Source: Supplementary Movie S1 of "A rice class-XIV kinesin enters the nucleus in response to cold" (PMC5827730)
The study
The authors characterise OsDLK, a rice class-XIV kinesin related to the Arabidopsis kinesins ATK1 and ATK5. They express it as a fluorescent fusion in tobacco BY-2 suspension cells and study its localisation and cellular functions.

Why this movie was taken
It follows the kinesin in a living cell during the later phases of mitosis and during cytokinesis. The BY-2 line stably expresses full-length OsDLK fused to GFP under the constitutive CaMV 35S promoter. Green is OsDLK-GFP, the only marker shown; there is no separate DNA, microtubule or cell wall label. Single panel. The exact imaging mode and frame interval are not stated for this movie. The printed date and clock time run from 4:46:01 PM to 5:46:47 PM, about 61 min. A second printed counter (-03:35.418 in the first frame, -05.013 in the last) does not match this span, so the file may join several recordings. Many frames are duplicates. Scale bar 10 µm.

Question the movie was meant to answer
Where is the OsDLK-GFP signal during later mitosis and cytokinesis, and does its distribution change over time?

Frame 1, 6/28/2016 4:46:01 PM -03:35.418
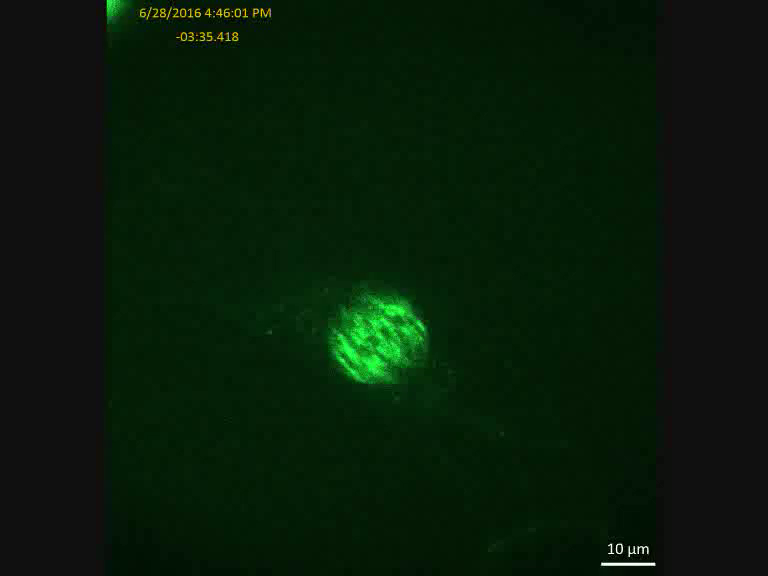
A tobacco BY-2 cell is in mitosis, with OsDLK-GFP concentrated in one compact body, most likely its metaphase spindle. In these cells the nucleus hangs in cytoplasmic strands. After envelope breakdown, a broad spindle without centrosomes aligns and separates the chromosomes. Between the daughter nuclei, the phragmoplast, two facing microtubule arrays, then delivers vesicles that build the cell plate outward to the parental wall. The related Arabidopsis kinesins ATK1 and ATK5 are minus-end-directed motors that help focus spindle poles, and both decorate spindle and phragmoplast microtubules (PMC9380777). The movie asks whether OsDLK follows these arrays and is redistributed as they change, though 35S-driven overexpression could broaden its apparent location.

Here OsDLK fills a barrel about 16–17 µm long and equally wide, streaked by roughly parallel strands. The strands suggest motor bound along spindle microtubule bundles. A dimmer zone with small dark gaps crosses them at mid-length, as expected if aligned chromosomes exclude the motor there. The wide, unfocused poles fit a plant spindle; a late-prophase nucleus is less likely, because it would not line its gaps up across a set of parallel strands. DNA and tubulin are unlabelled, so this rests on shape. Faint signal outside, probably in cytoplasmic strands, indicates that little OsDLK is elsewhere in this plane. No phragmoplast is visible yet.

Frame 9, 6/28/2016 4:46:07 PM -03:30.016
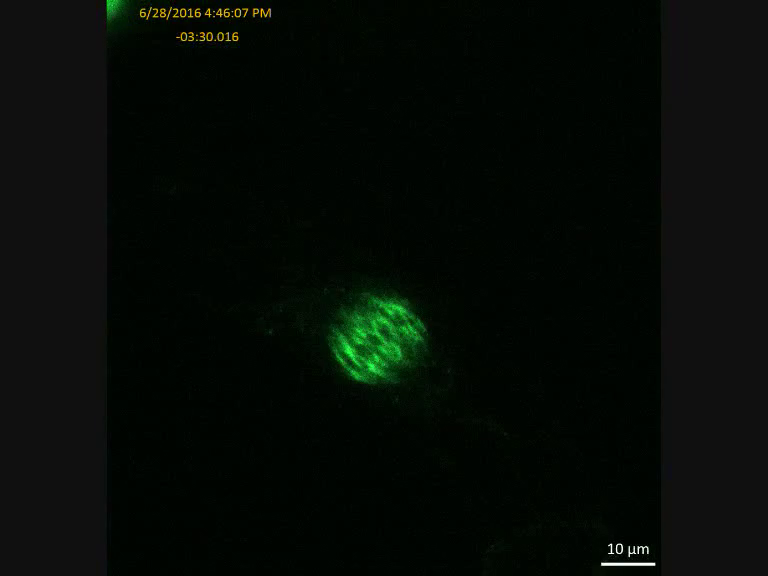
The cell holds the same metaphase arrangement over these six seconds: OsDLK's strands and gaps keep their positions, and the body neither lengthens nor splits. Neither chromosome separation nor redistribution of the motor is visible. The overall dimming affects the background too, so it doesn't show loss of OsDLK.

The clearer view does help with the stage. OsDLK runs in roughly parallel strands from one broad end to the other, and the small oval gaps between them line up in a row across the middle, at right angles to the strands. There the signal drops by about a third between two brighter half-spindles whose peaks lie about 5 µm apart. That pattern fits chromosomes aligned on a metaphase plate, each interrupting the motor's track, with OsDLK densest on the bundles that run from the plate toward each pole, probably kinetochore fibres. The curved outer strands follow the sides of the barrel, as spindle microtubules outside the chromosomes would. OsDLK shows no sharp focus at either pole, so this minus-end-directed motor is not visibly piled up at the minus ends; it decorates the spindle along its length.

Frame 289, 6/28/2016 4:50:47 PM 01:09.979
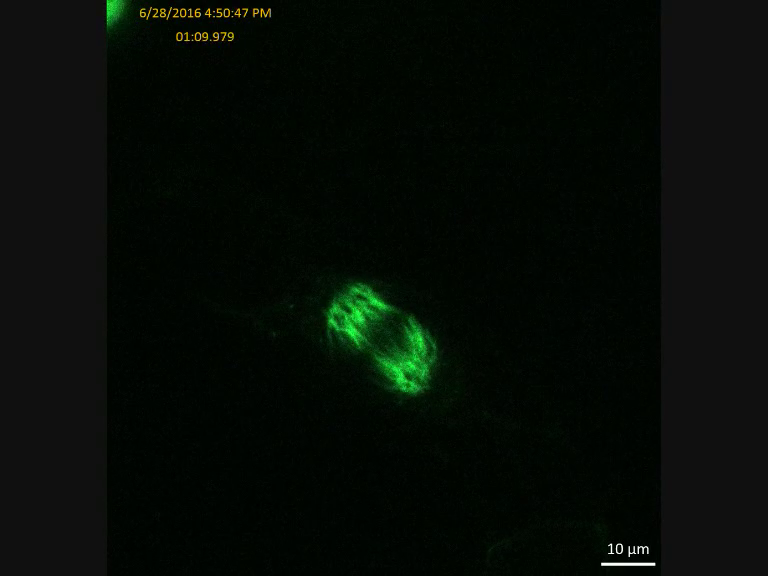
The cell has passed through anaphase, and OsDLK has shifted from a spindle-wide distribution to two masses at the daughter ends. The chromosomes separate first: the dark gaps at the equator lengthen into a widening zone crossed by straight fibres, and the bright half-spindle zones move apart from about 5 to 11 µm by 4:48, while the whole array has lengthened by only 2–3 µm. The spindle then elongates from about 16 to 23–24 µm by 4:49:40, at roughly 3 µm per minute, and becomes slimmer. Chromosome-to-pole movement leading spindle elongation is the order expected for anaphase A and B.

OsDLK next clears from the middle, briefly leaving side strands that bridge the ends, then two fibrous masses with only faint signal between them. Small gaps in a row within each mass are probably the separated chromosomes, and OsDLK already reaches past them toward the middle as short brushes of fibres.

A minus-end-directed motor would favour polar accumulation, but loss of midzone microtubules could clear it equally well, since tubulin is unlabelled. The wide central gap doesn't yet look like a phragmoplast, although the inner brushes may be where one begins.

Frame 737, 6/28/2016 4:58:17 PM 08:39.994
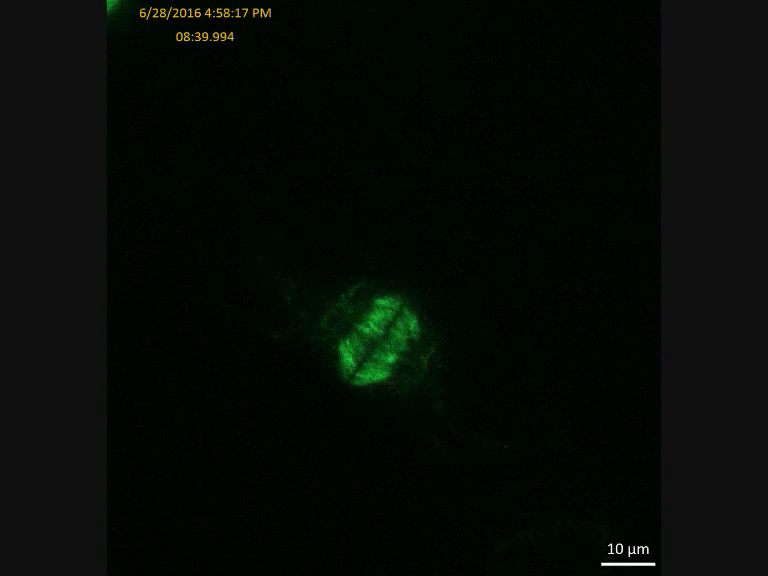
The cell has moved from anaphase into cytokinesis, and OsDLK has passed from the polar arrays to the phragmoplast. Within about two and a half minutes OsDLK brightens on the inner side of each chromosome set, and the two blocks thicken toward each other. They then face across a thin, straight dark line, probably where the cell plate is forming. Dark zones behind them, probably the daughter nuclei, separate them from polar arcs, supporting the earlier chromosome reading.

Afterwards the polar arcs fade, probably as remaining spindle microtubules disassemble. The phragmoplast widens along its midline from roughly 13 to 17 µm and becomes shallower, consistent with growth toward the parental wall.

OsDLK's return to the interzone weakens walking to the poles as the main cause of its earlier clearing; it more likely follows microtubule abundance. The dark midline fits exclusion from the plus-end zone, but sparse microtubules there would look the same.

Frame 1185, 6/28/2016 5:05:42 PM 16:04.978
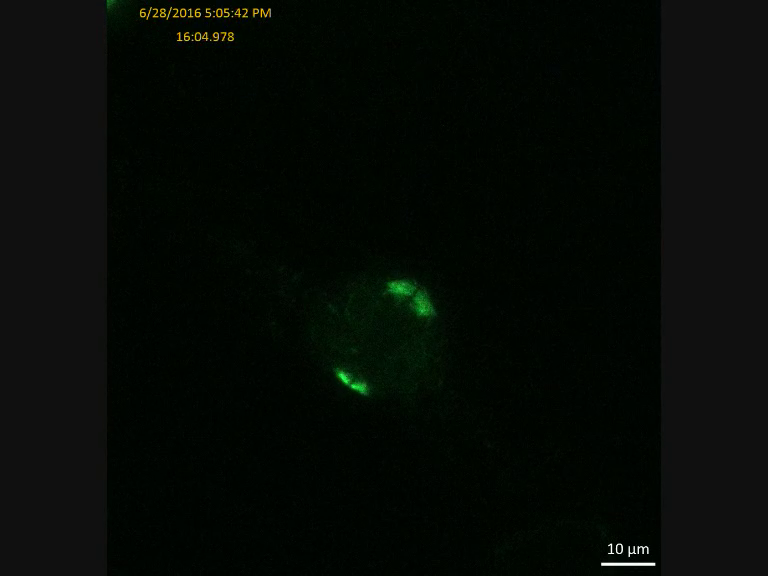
The phragmoplast is turning from a solid disc into an expanding ring, and OsDLK stays with its leading edge as the cell plate grows outward. OsDLK thins at the centre first, and within about two and a half minutes the middle is largely hollow, leaving faint strands on the daughter-facing sides that then fade too. In this optical section the ring appears as two paired clusters whose outer edges move from roughly 18 to 24 µm apart.

In other plant cells, phragmoplast microtubules depolymerise behind the maturing plate while new ones form at the margin; OsDLK is probably released and rebinds there, supporting the idea that it follows microtubule abundance. The dark midline persists within each cluster, so OsDLK still avoids the presumed plus-end zone.

Growth is uneven: one edge has advanced little and its pair has flattened into a thin band, perhaps because it has reached the parental cortex. The opposite pair remains thicker and moves farther. Without a wall marker, contact is unproven.

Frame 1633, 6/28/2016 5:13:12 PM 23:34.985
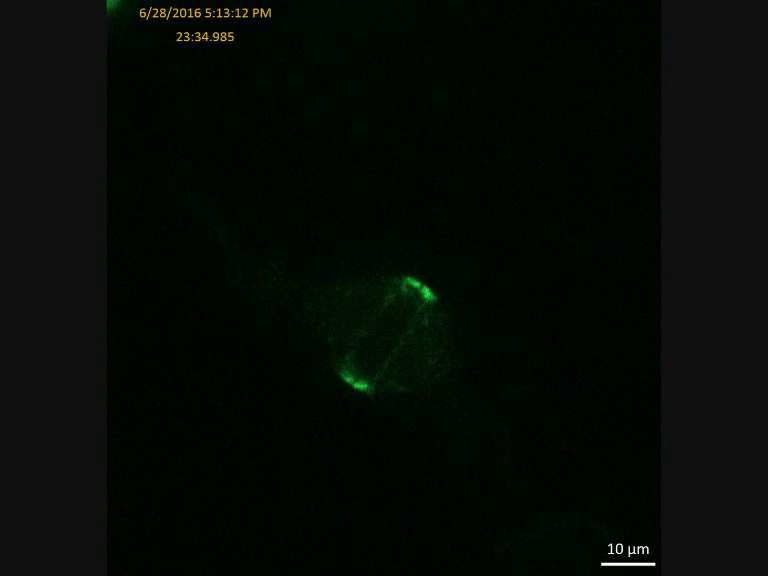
The phragmoplast is finishing its outward growth, and the last part of the ring is being taken apart. The later-expanding cluster of OsDLK first keeps its thick paired blocks, then thins from about 5:10 onward. By 5:13 it is a narrow cortical band, shortened across the midline from roughly 11 to 7 µm and resembling its earlier-flattened partner. The outer edges stay about 24 µm apart, so expansion has nearly stopped; this strengthens, but doesn't prove, the idea that both sides have reached the parental cortex. OsDLK probably leaves as microtubules depolymerise and are no longer replaced.

Meanwhile, OsDLK begins to mark two fine straight lines, one clear by 5:12, the other a minute later. They flank a dark band about 6–7 µm wide, too wide to be the plate alone. They may be new microtubules along the plate-facing surfaces of the daughter nuclei, or cytoplasm squeezed there. Faint signal beyond them could be released motor in cytoplasm or re-entering nuclei; this view cannot distinguish these.

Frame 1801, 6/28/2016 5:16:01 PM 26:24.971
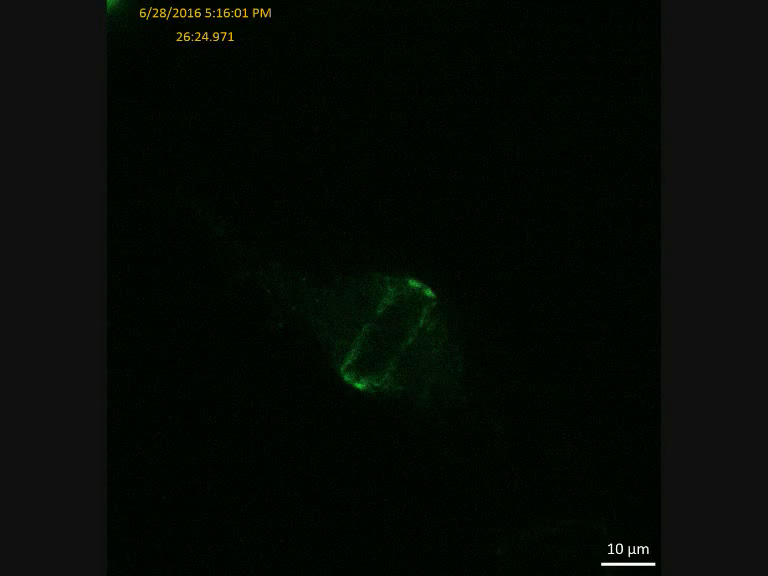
The cell is dismantling what remains of the phragmoplast, and OsDLK is moving from the cortical remnants to the inner faces of the two daughter halves. Both cortical bands lose signal over these three minutes, ending as short patches, probably as their last microtubules depolymerise. They stay about 24 µm apart, so outward growth has stopped.

Over the same period the two fine lines become thicker and more continuous, and they join the cortical bands at their ends. Because they strengthen while the bands fade, this is not just bleaching. They become uneven and slightly wavy, and stay roughly 7 µm apart. In other BY-2 cells, microtubules reappear around daughter nuclei at this stage, so OsDLK is probably rebinding there. Motor in thin cytoplasm around the nuclei would look similar.

The central space still excludes OsDLK; it presumably contains the plate, perhaps with vacuoles or organelles beside it. Diffuse signal beyond the lines shows no clear nuclear outline, so nuclear re-entry remains undecided.

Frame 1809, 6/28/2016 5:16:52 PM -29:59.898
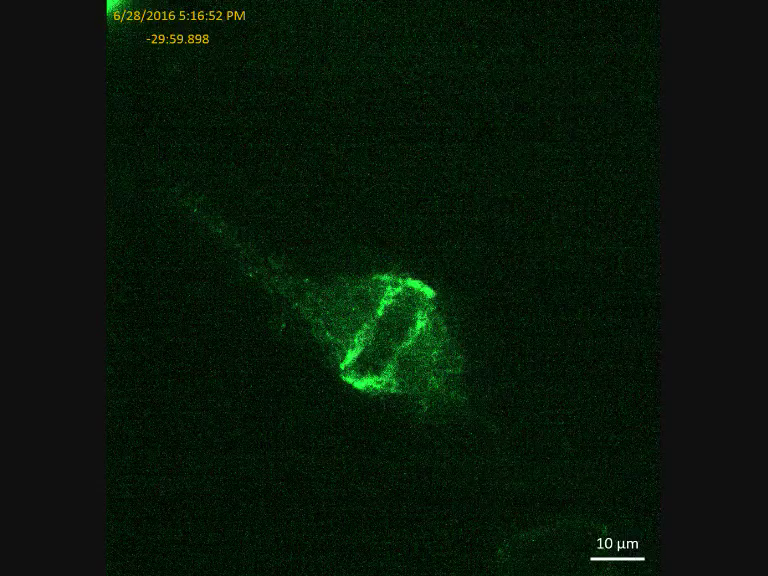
The cell stays in the same late-cytokinesis state over these 51 seconds. OsDLK still marks the two cortical remnants and the inner faces of the daughter halves, and the remnants remain about 24 µm apart. The counter has reset and the background has brightened too, so a new recording with higher sensitivity probably explains most of the apparent gain, rather than new OsDLK or rebinding.

The inner lines do look broader and patchier, and one now curves slightly inward and no longer clearly meets its cortical band. This could be microtubule remodelling around the daughter nuclei, cytoplasm shifting, or a small change of focus.

The stronger signal shows that some OsDLK lies in the daughter cytoplasm, as a diffuse, uneven haze with a few puncta, tapering into a long strand on one side. This is probably released or unbound motor, and overexpression may enlarge that pool. The central space stays depleted, with no distinct line of OsDLK on the presumed plate, and neither daughter nucleus has a clear outline, so nuclear re-entry is still unresolved.

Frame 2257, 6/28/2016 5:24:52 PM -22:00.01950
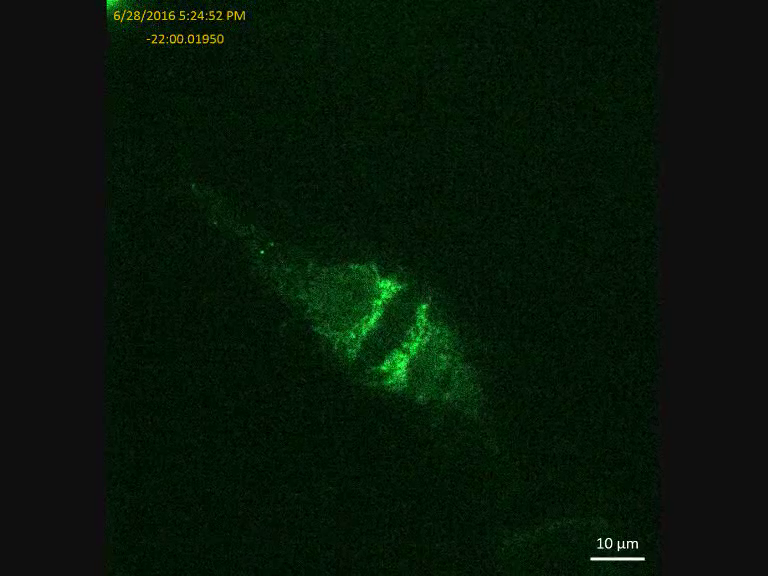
The cell is clearing the last cortical phragmoplast remnants, and OsDLK is now mostly on the plate-facing side of each daughter. One remnant thins to a fine arc by 5:20 and has gone by about 5:21; the other keeps a thread across the gap until about 5:22, then survives only as a thick patch at the end of one inner line. After that the two lines no longer connect, as expected if the last microtubules spanning the division zone have disassembled.

As those bridges fail, the lines move apart from about 7.5 to 9 µm between centres, mostly from 5:20 to 5:21, and then hold. The close timing suggests that the remnants had been tethering the two sides, but growth or rounding of the nuclei could do the same. OsDLK has not followed the plate itself.

By about 5:21 OsDLK also runs from the ends of both lines along the flanks of rounded, hazy regions behind them, the clearer one roughly 12 µm across with a faint rim. These are probably the nuclei, which strengthens the idea of motor on microtubules at the nuclear surface, though compressed cytoplasm remains possible. The haze could be OsDLK re-entering the nuclei or out-of-focus cytoplasm; it is no brighter inside the clearer rim than in the cytoplasm beside it. Thicker clusters at opposite ends of the two lines may mark microtubules reaching toward the cortex.

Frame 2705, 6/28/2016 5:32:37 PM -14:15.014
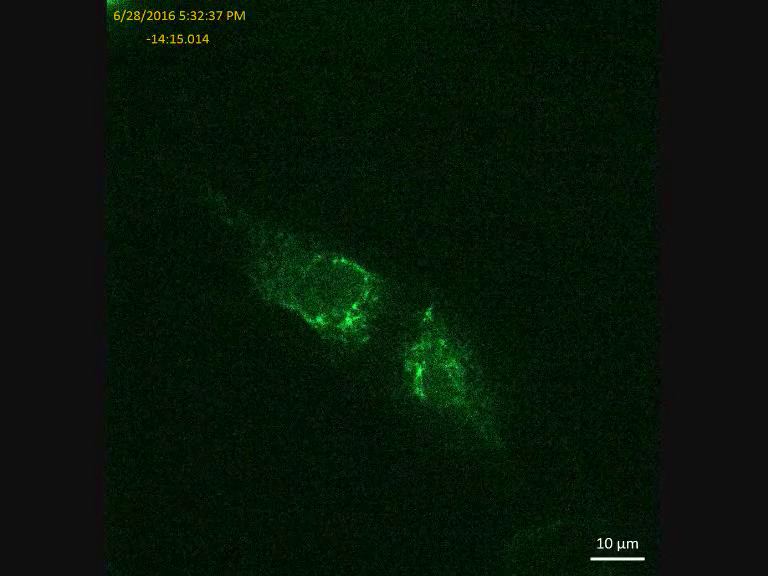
The daughters are leaving cytokinesis, and OsDLK is changing from two plate-facing bands into uneven shells around what are probably the daughter nuclei. In one daughter, the band curves around the rounded region by 5:27–5:29, then breaks into a beaded rim about 11 µm across. The other follows by about 5:31, with patches appearing on its far side. A rim that follows a rounded body strengthens the nuclear reading and the idea of motor on perinuclear microtubules. In other plant cells, microtubules are nucleated at the nuclear surface (PMC3842039); thin cytoplasm could still contribute.

The depleted gap widens from roughly 6 to 11 µm, mostly after 5:27, probably as the nuclei move or round up away from the new wall. A neighbouring cell's edge stays in place, so stage drift is not the cause, although a focus shift in this cell could contribute.

The bands also dim, through motor release, spreading or bleaching. At the end the haze inside the rim is no brighter than the surrounding cytoplasm, so strong nuclear import of OsDLK isn't evident yet.

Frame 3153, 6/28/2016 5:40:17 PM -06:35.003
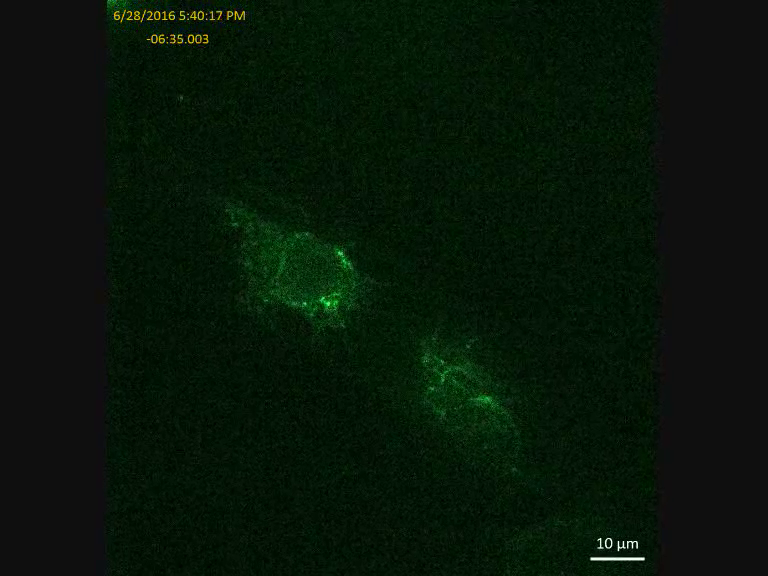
The daughters are entering interphase organisation, and their nuclei are probably moving away from the new wall, taking OsDLK's perinuclear network with them. The depleted gap widens from about 11 to 15–17 µm, with both daughters' signal retreating from the division plane, the clearer rim by about 5 µm. A neighbouring cell's edge stays still, so the cell has not simply drifted. In other BY-2 cells, nuclei migrate toward the daughter-cell centre at this stage, guided by the cytoskeleton.

In one daughter, OsDLK keeps its brightest clusters on the plate-facing side, but a thin line on the far side now nearly closes the rim. Short spurs outside it, clearest around 5:37, could be microtubules growing outward. In the other, the plate-facing point fades in the last few minutes, while a bright streak grows and curves beside a rounded hazy region, perhaps the nucleus; this daughter has also blurred, so a focus change could have revealed the streak.

OsDLK is about a quarter dimmer inside the first rim than in nearby cytoplasm, so strong nuclear import still isn't evident.

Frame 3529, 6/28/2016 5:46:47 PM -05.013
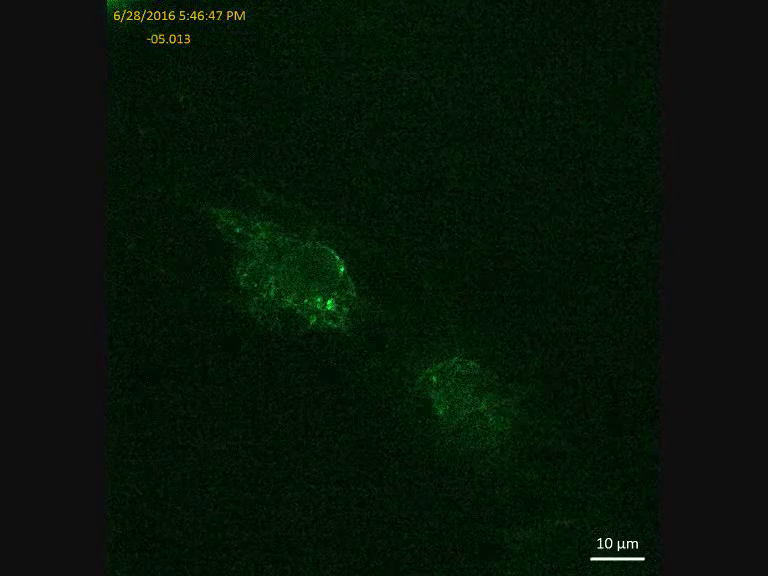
The daughters remain in early interphase organisation: OsDLK is losing its nearly closed perinuclear shell, stays in the surrounding cytoplasm, and begins to mark the cell's sides. In the first daughter, the far-side line fades within about a minute, so the near-complete rim was short-lived. The plate-facing rim thins into a smoother arc, and clusters along one flank of the probable nucleus resolve into a few bright puncta amid short strands. This fits remodelling of perinuclear microtubules; in interphase rice cells OsDLK-GFP also forms puncta strung along microtubule-like lines (PMC9181729), so the puncta need not be overexpression aggregates.

On both sides of this daughter, very faint straight strands become clear after about 5:41. They run along the cell's long axis, about 21–27 µm apart, close to the width at which the phragmoplast stopped. They probably lie at the lateral cortex, where OsDLK decorates cortical microtubules in interphase BY-2 cells (PMC9181729). A slow focus shift could also have uncovered them.

In the second daughter, OsDLK's streak curves along the hazy region by 5:41, straightens, and is largely gone by 5:43. A beaded plate-facing edge returns around 5:45, which makes a focus shift as likely as microtubule turnover.

The depleted gap fluctuates without clear further widening, so nuclear migration may be slowing. OsDLK doesn't return to the presumed new wall, and the first nucleus's interior stays slightly dimmer than the cytoplasm around it, so strong nuclear import remains unsupported to the end.

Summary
A BY-2 cell divides in two steps: a spindle separates the chromosomes, then a phragmoplast guides vesicles that build the cell plate outward. OsDLK-GFP is redistributed in step with both. At 4:46 it fills a streaked barrel about 16–17 µm long with a row of gaps across its middle, most likely a metaphase spindle. By 4:50 the array has lengthened to 23–24 µm and OsDLK has cleared from the middle, leaving two polar masses, as expected in anaphase. By 4:58 it forms two blocks facing across a thin dark midline, the young phragmoplast. By 5:05 the centre has hollowed, and OsDLK marks an expanding edge that stops at about 23–24 µm across. The edge remnants are nearly gone by 5:24, while OsDLK builds up on the plate-facing sides of the daughter nuclei. It then forms uneven perinuclear shells (5:32), and the daughters' signal moves apart to about 15–17 µm (5:40). By 5:46 arcs, puncta and cytoplasmic haze remain, with very faint strands along one daughter's sides, probably at the cortex. OsDLK probably follows microtubule abundance, as ATK1 and ATK5 do in Arabidopsis (PMC9380777), but tubulin was unlabelled here.

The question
The movie answers clearly that OsDLK-GFP changes distribution, and partly where it sits. The signal passes from the probable spindle (4:46) to its polar halves (4:50), both sides of the phragmoplast midline (4:58), the expanding margin (5:05), cortical remnants plus plate-facing lines (5:13–5:16), plate-facing bands (5:24), perinuclear shells and cytoplasm (5:32–5:46), and finally faint peripheral strands (after about 5:41). It stays depleted at the midline and presumed plate. Assignments to spindle, nucleus, plate and cortex rest on shape and timing, because DNA, microtubules and wall are unlabelled. This is one cell with overexpressed protein, and sensitivity probably changed at 5:16, so brightness cannot be compared across that break. Localisation alone does not show function or direction of movement.

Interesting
First, OsDLK leaves a sharp dark midline through phragmoplast expansion (4:58–5:05). The depletion is certain; its cause is not. The motor may avoid plus-end zones, or microtubules may be sparse there. ATK5 was reported to track plus ends in tobacco cells (PMC9380777), so the related motors may differ. Imaging OsDLK with tubulin and a plus-end marker such as EB1, and comparing a motor-dead version, would separate these.

Second, OsDLK strengthens on plate-facing lines while the cortical remnants fade (5:13–5:24), and the lines step apart from about 7.5 to 9 µm as the last bridges between them fail (5:20–5:22). I am confident of the shift and moderately confident that the lines are perinuclear microtubules. The motor could help organise them or simply bind them. Tubulin and nuclear-envelope labels, photoconversion of phragmoplast OsDLK, and brief microtubule depolymerisation would test this.

Third, as the daughters' signal separates (5:27–5:40), OsDLK's shells break up, and puncta beside one probable nucleus and faint peripheral strands follow (5:41–5:46). Nuclear migration is likely, since a neighbouring cell stays still; any role for OsDLK in it is a guess. The strands may be the returning cortical array, which OsDLK decorates in interphase (PMC9181729), but a focus shift could also reveal them. The puncta could be microtubule-associated sites or aggregates. Native-promoter expression, tubulin imaging in three dimensions, knockdown of the tobacco homologues with nuclear tracking, and FRAP of the puncta would help.

